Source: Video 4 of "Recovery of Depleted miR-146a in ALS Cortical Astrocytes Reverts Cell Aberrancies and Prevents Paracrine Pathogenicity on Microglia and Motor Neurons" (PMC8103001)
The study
The authors culture astrocytes from the cortex of 7-day-old SOD1-G93A (mSOD1) mice, an ALS model, and wild-type mice for 13 days. They test what two treatments, transfection with the microRNA precursor pre-miR-146a or the compound dipeptidyl vinyl sulfone (VS, 10 µM, 24 h), do to the mSOD1 cells.

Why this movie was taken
It belongs to the set of unstimulated (baseline) calcium recordings, before glutamate. It shows treated mSOD1 astrocytes; the treatment is probably VS, but the text is ambiguous and it could be pre-miR-146a. Cells are loaded with the calcium dye Fura-2, excited at 340 and 380 nm. The paper's colour code is the 340/380 ratio, higher with more intracellular calcium; no colour key is printed here, and blue is presumably low and green higher. Single panel, 40x objective. Image pairs were recorded every 250 ms and baselines lasted 5 min; playback speed and the span shown are not stated. No clock or scale bar.

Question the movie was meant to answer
What are the level and behaviour of intracellular calcium in treated mSOD1 astrocytes without stimulation?

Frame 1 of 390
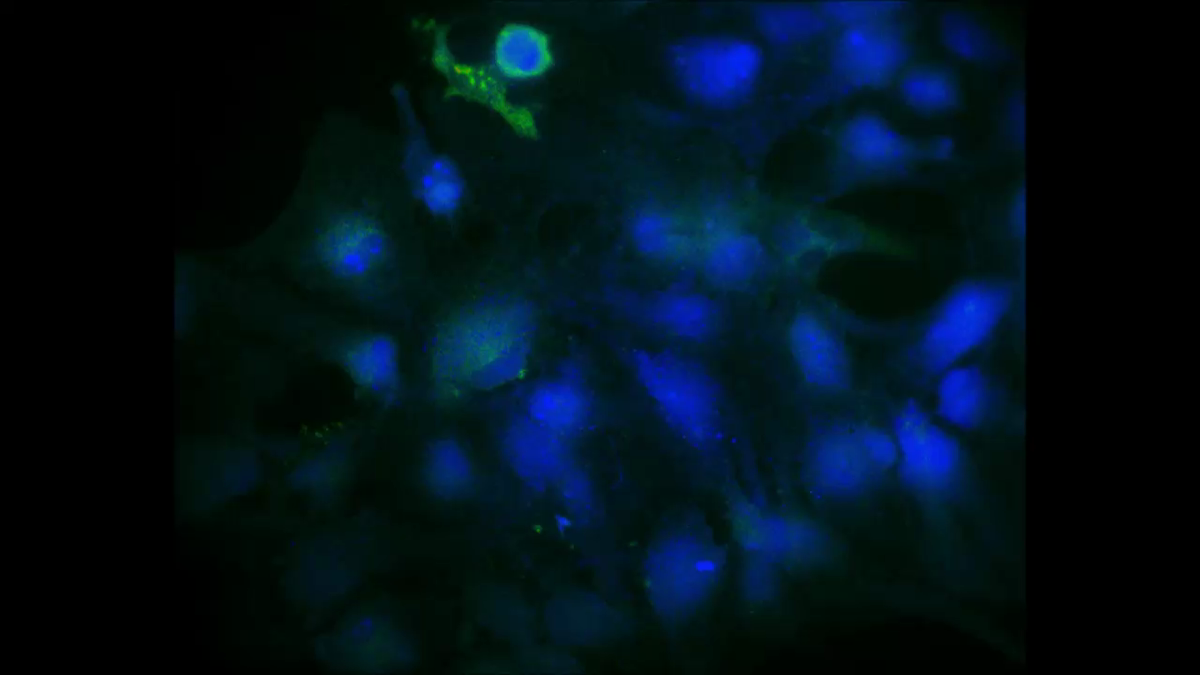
These are cortical astrocytes from SOD1-G93A mice, treated to see whether the ALS phenotype can be corrected, and left unstimulated. An astrocyte normally holds cytosolic calcium near 100 nM: plasma-membrane pumps and exchangers expel it, SERCA loads it into the endoplasmic reticulum, and mitochondria buffer the rest. Spontaneous signals arise when IP3 receptors release stored calcium or membrane channels admit it, and gap junctions can pass the signal to neighbours. mSOD1 is thought to disturb this handling, so the recording asks whether treated cells rest low and quiet or fire on their own.

At this moment most of the culture appears to be at rest. Nearly all somata, lying in a layer of flat, thin cytoplasm with a few cell-free gaps, report a low Fura-2 ratio; they stand out partly because the thick perinuclear region holds more dye. A few cells differ. One broad, flat astrocyte has a modestly higher, stippled ratio, and a rounded cell has a high rim around a lower centre. Beside it, an irregular, granular cell or fragment has the highest ratio. Its puncta could be calcium-rich organelles, but trapped dye or autofluorescence in a stressed cell is equally plausible. One frame cannot tell sustained elevation from a transient.

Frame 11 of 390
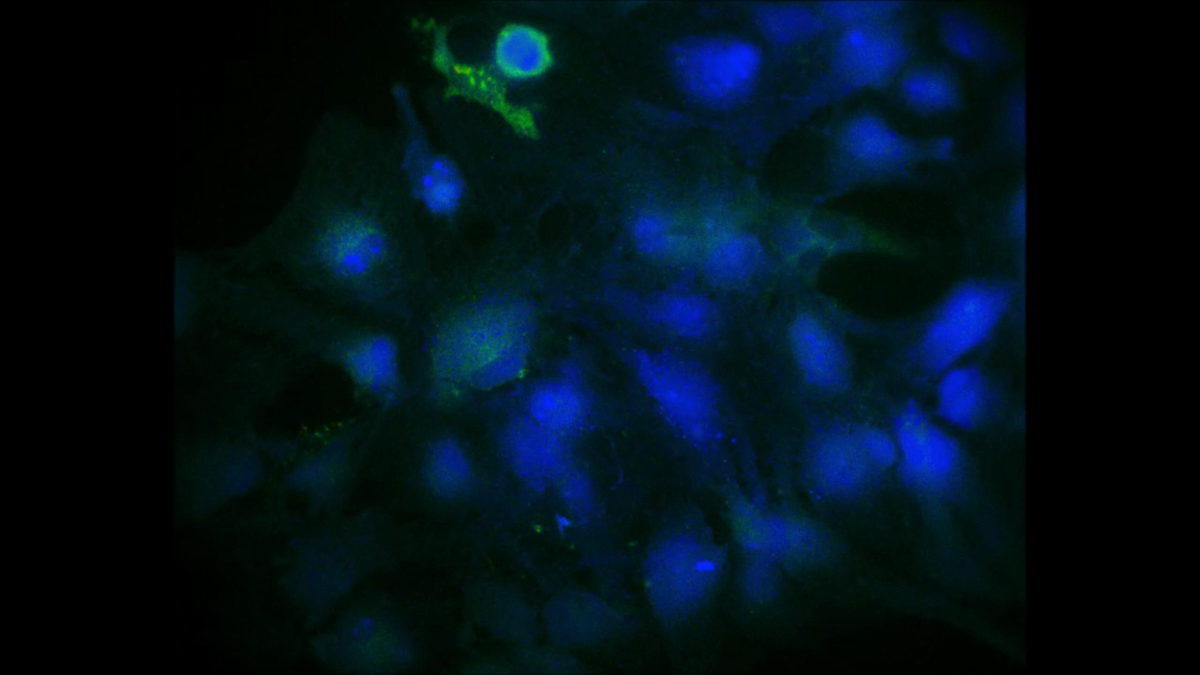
The astrocytes have had no recorded time in which to change: frames 1 and 11 show the same stored ratio image, and the crisper grain in frame 11 is the video encoding settling. The matching Fura-2 ratios therefore say nothing yet about whether leak into the cytosol is balanced by extrusion and reuptake, and they cannot exclude a transient or a wave between neighbours.

The sharper rendering does help in reading the cells. Resting somata have a low, fairly even ratio. The broad, flat astrocyte is stippled at a modestly raised ratio, and a hazy, moderately raised zone covers a cluster of somata near the centre of the culture. The rounded cell keeps its high rim around a lower centre, beside the granular cell with the highest ratio. Whether its puncta are a lasting state, such as impaired clearance or dye caught in organelles, or a brief release remains open until a later image is shown.

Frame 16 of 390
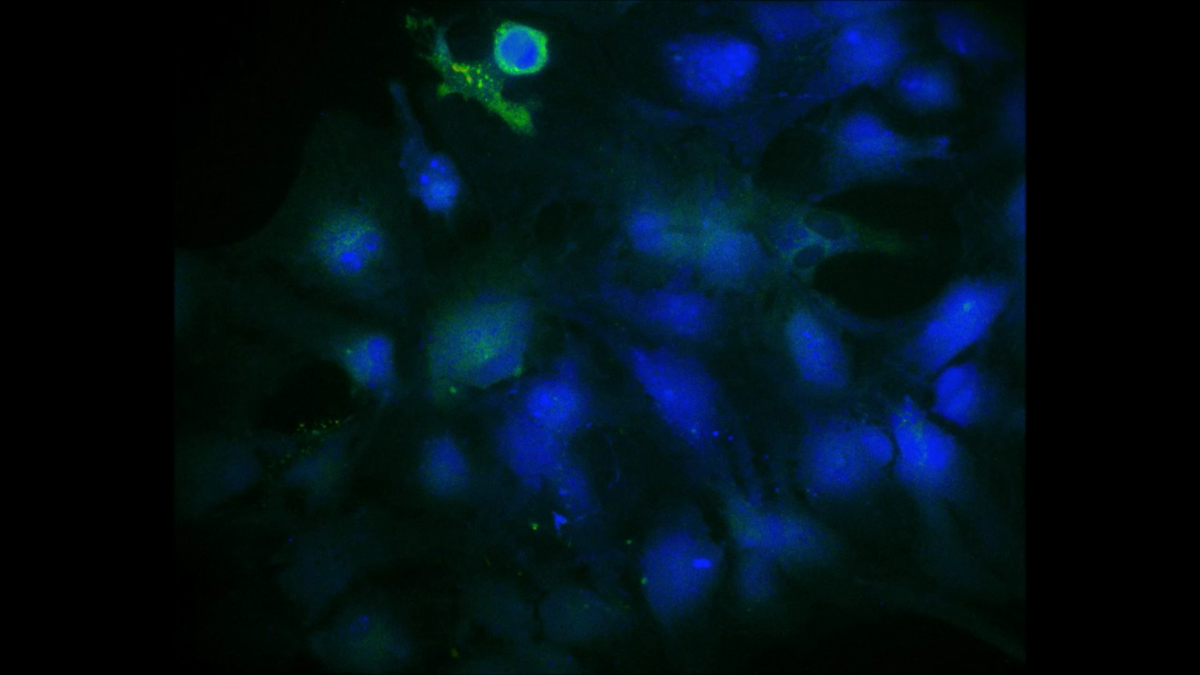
The astrocytes appear in a second, separate calcium image, and no soma in it shows a clear rise. Three somata read slightly lower than before: a broad soma, the small rounded body at its edge, and a soma with a short tapered process across the large cell-free gap. They could be recovering from earlier signals, but the culture also shifts and fine structure sharpens in the same step, so this is weak evidence for a fall in calcium.

The sharper plane shows more of how the signal is arranged inside cells. Beside the large gap, fine net-like cytoplasm surrounds two small, sharply bounded ovals. They hold far more dye than the empty gap, so they are more likely nuclei or vacuoles than openings in the sheet. One nearby soma now shows a few higher-ratio specks toward its tapered end. These could be dye held in ER, mitochondria or lysosomes coming into focus; a very local release cannot be excluded, but the rest of that soma stays low.

The rounded cell's low centre is now cleanly bounded and is probably its nucleus, ringed by higher-ratio cytoplasm. That cell and its granular neighbour stay high in both images without raising the cells around them.

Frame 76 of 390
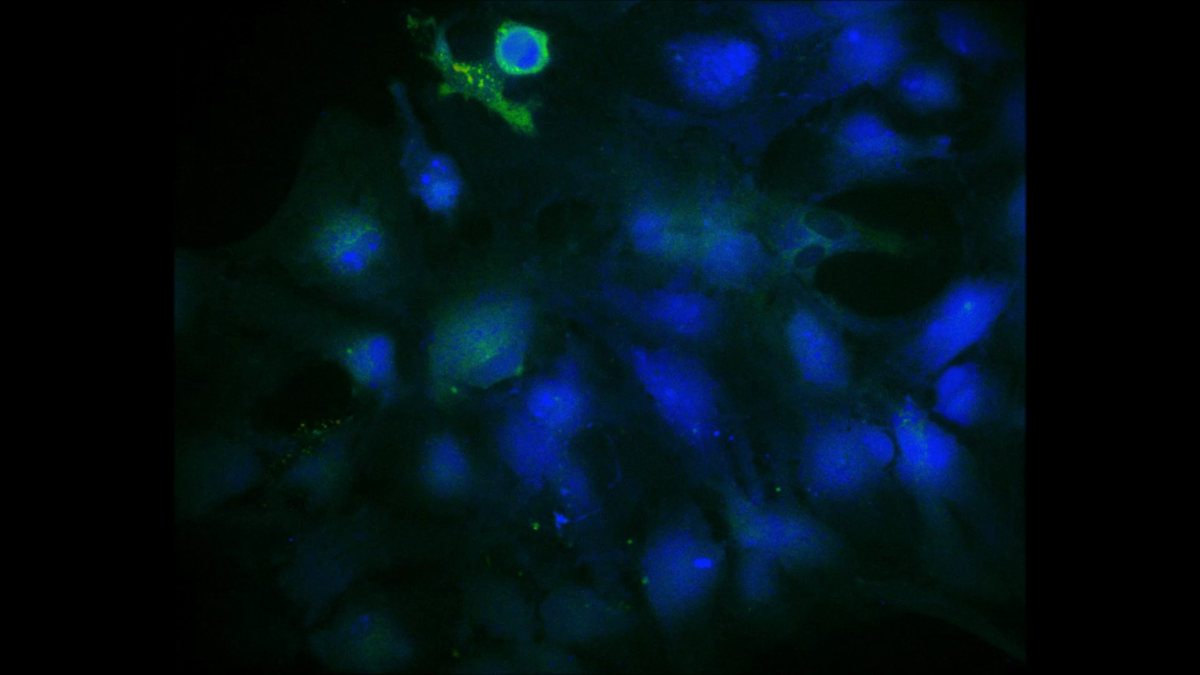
The somata stay at rest, but the thin cytoplasm between them is not silent. A patch beyond the broad, flat astrocyte, toward the hazy central somata, raises its display ratio by about a third in the image shown at frames 46–60 and is back down in the next. A second, fainter patch grows between those central somata and the oval soma beside the large gap at frames 61–76. Brief, local rises of this kind fit release from a small cluster of IP3 receptors or local entry in a flat process, cleared before it recruits a whole cell; the movie does not identify the source.

Each calcium image is held for 15 frames, so this interval adds only four new samples at an unstated spacing. If the images sample the 5 min baseline evenly they lie about 12 s apart, and short transients between them would be missed.

The specks at the tapered end of one soma persist while the rest of that cell stays low, which favours dye held in organelles. A tiny point in the thin cytoplasm, already present at a low ratio, turns high-ratio in place. A stationary organelle changing its calcium could do this, as could slight movement between the two excitations. The broad, rounded and granular cells keep their raised ratios.

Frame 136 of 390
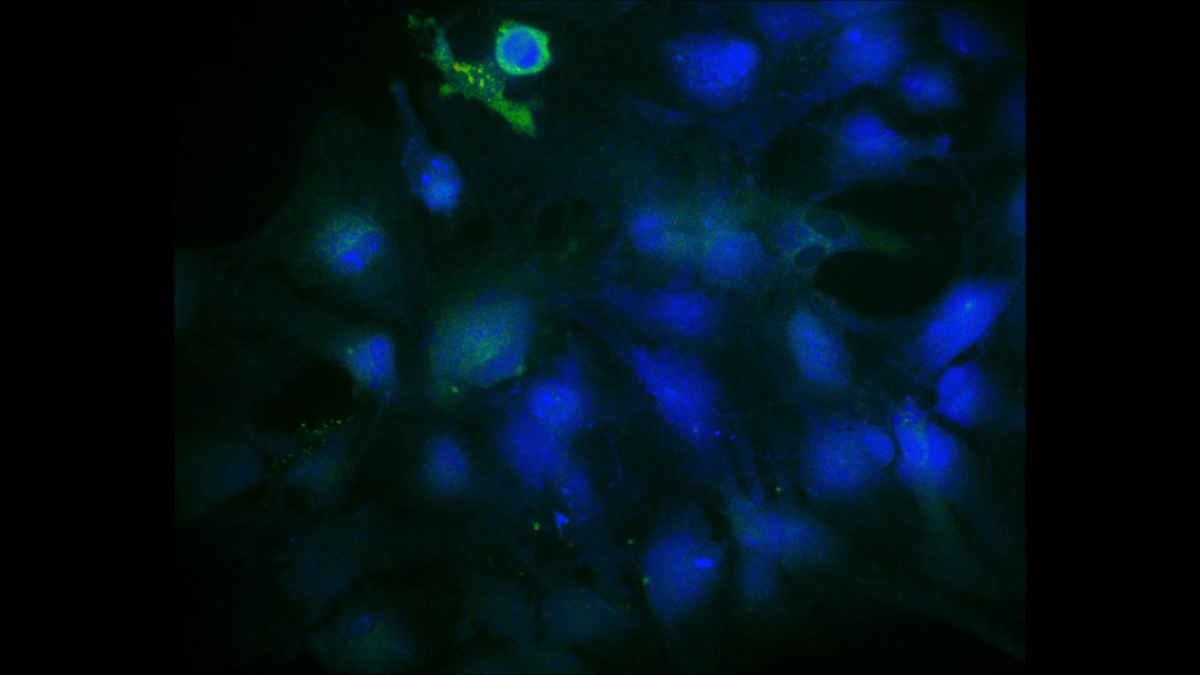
One astrocyte shows a spontaneous calcium rise, the first clear one in a soma. The oval soma beside the large cell-free gap goes up at frame 91, peaks about a third above its starting display ratio at 106, holds nearly level at 121 and is halfway back down by 136. Neighbouring somata stay low, so focus or illumination is unlikely to explain it. The rise takes two successive calcium images and the fall at least two; at a presumed 12 s per image that is tens of seconds, which fits slow release through IP3 receptors, probably with some calcium entry, followed by SERCA reuptake and extrusion. The movie cannot separate these sources.

The thin cytoplasm between the broad, flat astrocyte and the central somata rises for a second time, at frames 121 and 136, higher than before and over a wider patch. Its return in the same place makes a repeatedly active microdomain or process more likely than noise.

At frame 136 the cell with the specks also begins to change: the part of its process next to the soma is up by roughly 45%, while the soma and the far process are still near rest. None of these signals crosses to a neighbouring soma, and the persistently raised cells remain unchanged.

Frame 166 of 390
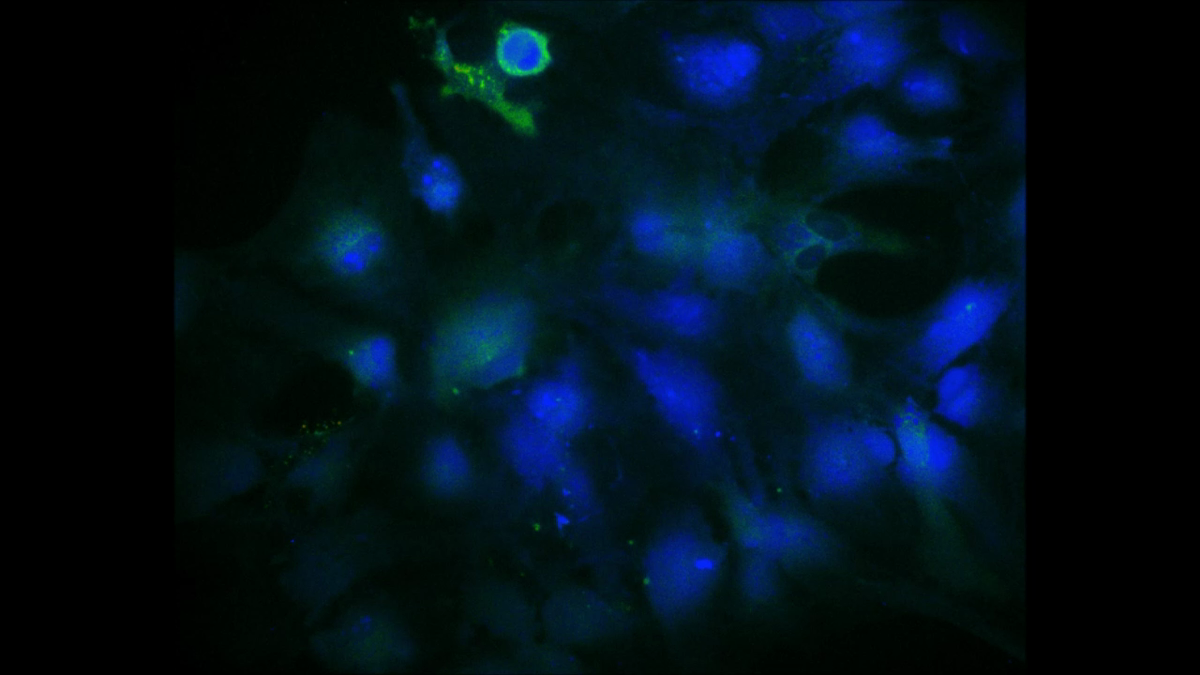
The slender astrocyte fires a spontaneous calcium transient, the strongest so far. In the image before, only the process next to its soma was raised; in the image shown at frames 151–165 the soma's display ratio is up nearly threefold and the long process leading away from the cell-free gap roughly twofold. By 166 the process has largely recovered and the soma about halfway. The signal therefore probably began in the process close to the soma and then took over the whole cell, as regenerative IP3-receptor release can do, possibly helped by calcium entry; SERCA and extrusion would then bring it down. Only one image catches the peak, so the true rise time and peak are unknown; at a presumed 12 s per image, the main event lasts some tens of seconds or less.

The rounded body pressed against it stays low along a sharp boundary, so what looked like one soma is probably two overlapping cells, and the signal did not cross between them. The oval astrocyte has returned to its starting ratio by 151, ending its first transient. The thin cytoplasm beyond the broad, flat astrocyte is still raised at 151 and falls by 166, when a new patch brightens beside the soma with a short tapered process. The persistently raised cells stay unchanged.

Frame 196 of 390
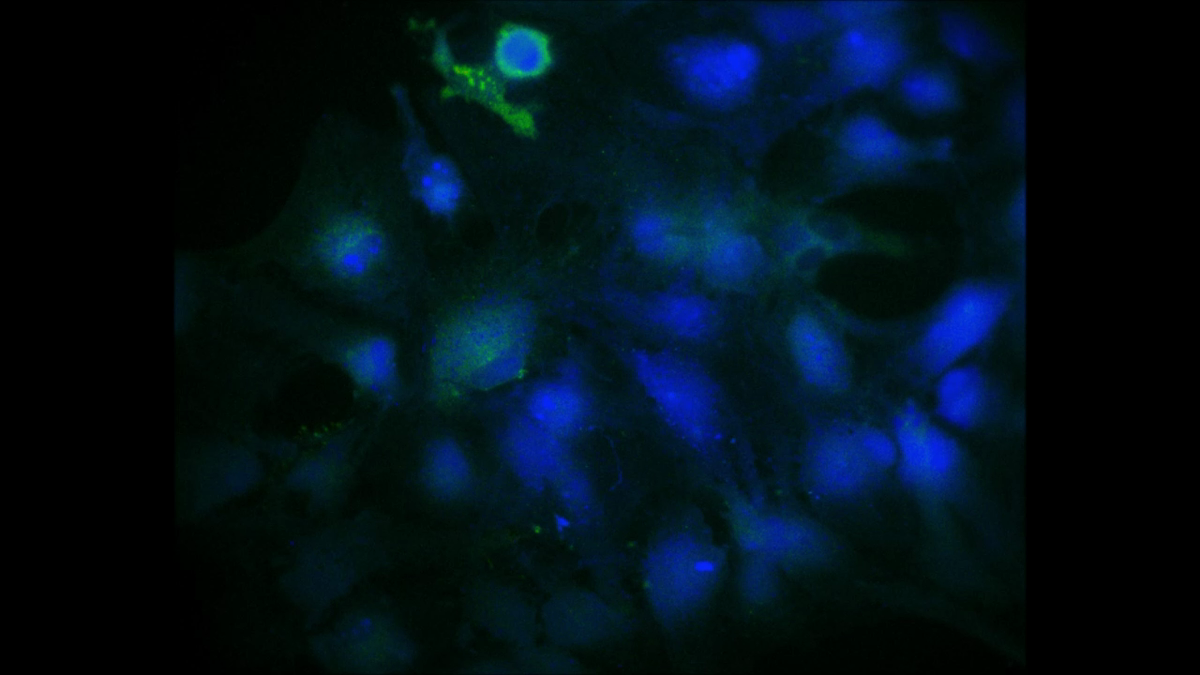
The slender astrocyte completes most of its recovery: its soma is still about 30% above rest at frame 181 and within about 10% at 196, while its process is near its starting level. The decline spans several calcium images with no plateau, which fits pumps and SERCA clearing the calcium once release has stopped.

Meanwhile two other cells on opposite sides of the large cell-free gap rise. The oval astrocyte, which had returned to rest, goes up again at 181 and 196, reaching less than half its first peak above rest. The soma with the short tapered process climbs by about a third over the same images, after the thin cytoplasm beside it brightened first. A small patch of thin cytoplasm among the faint cells far from the gap also rises by about half at 196. The oval's repeat suggests slow oscillation, for which ER refilling and recovery of IP3 receptors would set the pause, though two events do not establish a rhythm.

The near-simultaneous rises round the gap could reflect a shared diffusible signal or coupling, but no front is visible and coincidence is as likely. Focus and position drift in these same images and account for some softened specks and the rounded cell's brighter centre.

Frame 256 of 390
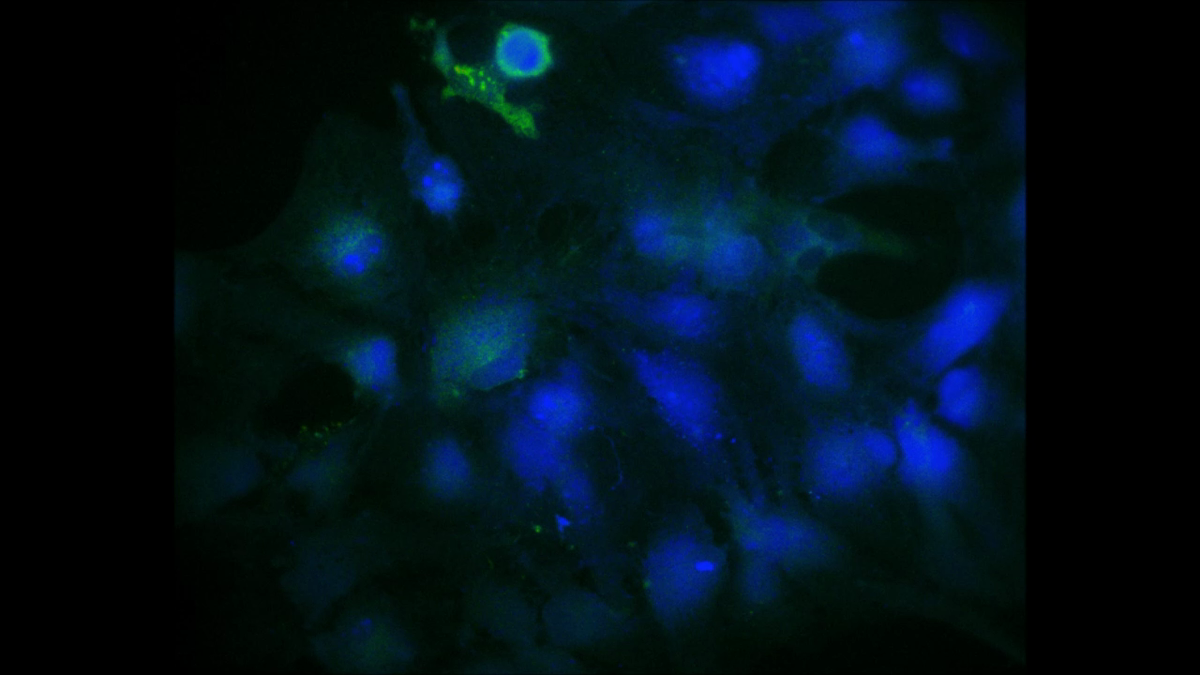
Several astrocytes come back to rest while new, brief signals appear in the thin cytoplasm. The oval cell beside the large gap loses its second, smaller rise by frame 211 and then drifts slightly below its starting display ratio by 256. The soma with the short tapered process comes down more slowly, over about four calcium images, and is near rest by 256. Both recoveries fit extrusion and SERCA reuptake; the slower one may reflect residual release, continued entry or weaker clearance, which the movie cannot separate.

The largest new event is at frame 226: a flat sheet of cytoplasm beside a large soma, near the rounded cell, turns clearly higher-ratio within sharp, cell-like borders, then is back at rest by 241. The adjoining soma hardly changes. Such a one-image rise shows that a transient can begin and end within about two sampling intervals, so others have probably been missed.

At 256 the patch beyond the broad, flat astrocyte rises a third time, and a small patch of thin cytoplasm nearer the edge of the culture brightens too. The hazy zone over the central somata is separate and simply stays raised. No wave links these sites, and the slender astrocyte, the rounded, granular and broad cells keep their states.

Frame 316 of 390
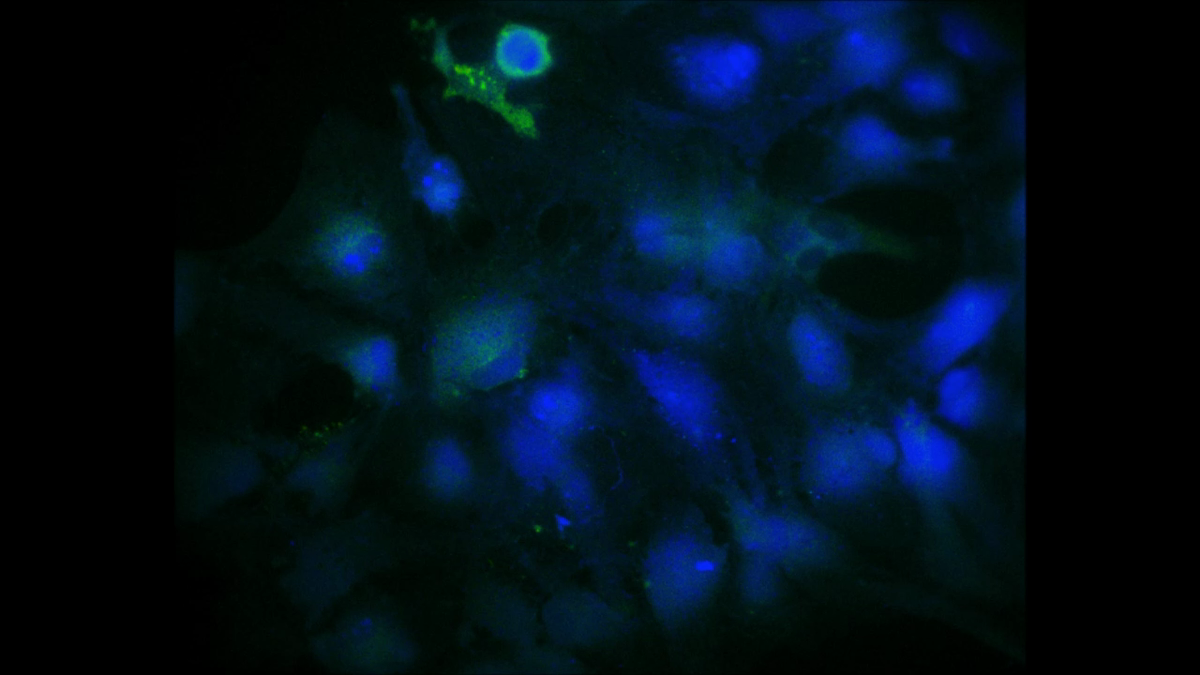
A soma that has been quiet so far, lying beside the hazy central somata, raises its calcium slowly. Its display ratio steps up at frame 271 and keeps climbing at 286, 301 and 316, to nearly half above its resting level. A ramp over four successive calcium images, about 45 s at a presumed 12 s each, is far slower than the slender cell's transient. Sustained store-operated or other entry, continued IP3 production or slow clearance could each produce it.

At 301 the broad soma next to the slender astrocyte also steps up by 15–20%, together with the small rounded body at its edge, and both stay raised at 316. They change in the same image, so they may be parts of one cell, or two cells that share the signal through contact; their shared onset is the closest thing here to coordination. The slender astrocyte touching them does not follow.

A patch of thin cytoplasm among the fainter cells brightens at 286 and fades over the next two images. The oval astrocyte changes little: it recovers a few percent at 271 from its dip but stays below its starting ratio, so it does not fire here. No wave is visible, and the persistently raised cells are unchanged.

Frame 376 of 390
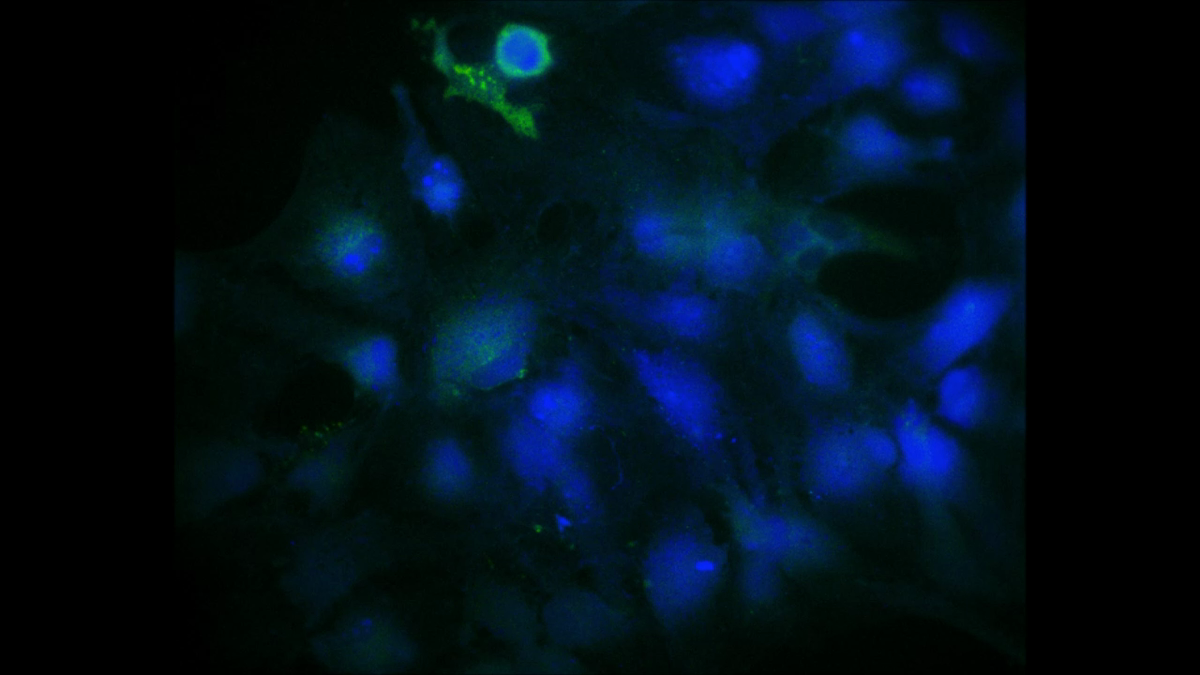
The soma beside the hazy central cells completes its slow transient: its display ratio peaks at frame 331, then falls at 346 and 361 and reaches rest at 376. The whole event spans about seven calcium images, with a fall somewhat faster than the rise, as expected once entry or release stops and clearance dominates. The broad soma and the small rounded body beside the slender astrocyte ease back as well, the broad soma more completely.

The soma with the short tapered process, across the large gap, fires again: at 376 its ratio is about 40% above the previous image, slightly more than in its earlier rise. One image cannot show how long this lasts. The oval astrocyte stays low through 361 and rises only slightly at 376, still no higher than at the start.

Smaller signals appear in processes. A strand of thin cytoplasm beside the broad soma brightens at 346, and another narrow strip near the central cells is raised from 346 to 376. One end of the granular cell turns still higher for a single image at 361, so that cell is not completely static; a brief calcium entry in a stressed cell, or dye movement, could explain it. The rounded and broad, flat cells stay raised, and no wave links any of these events.

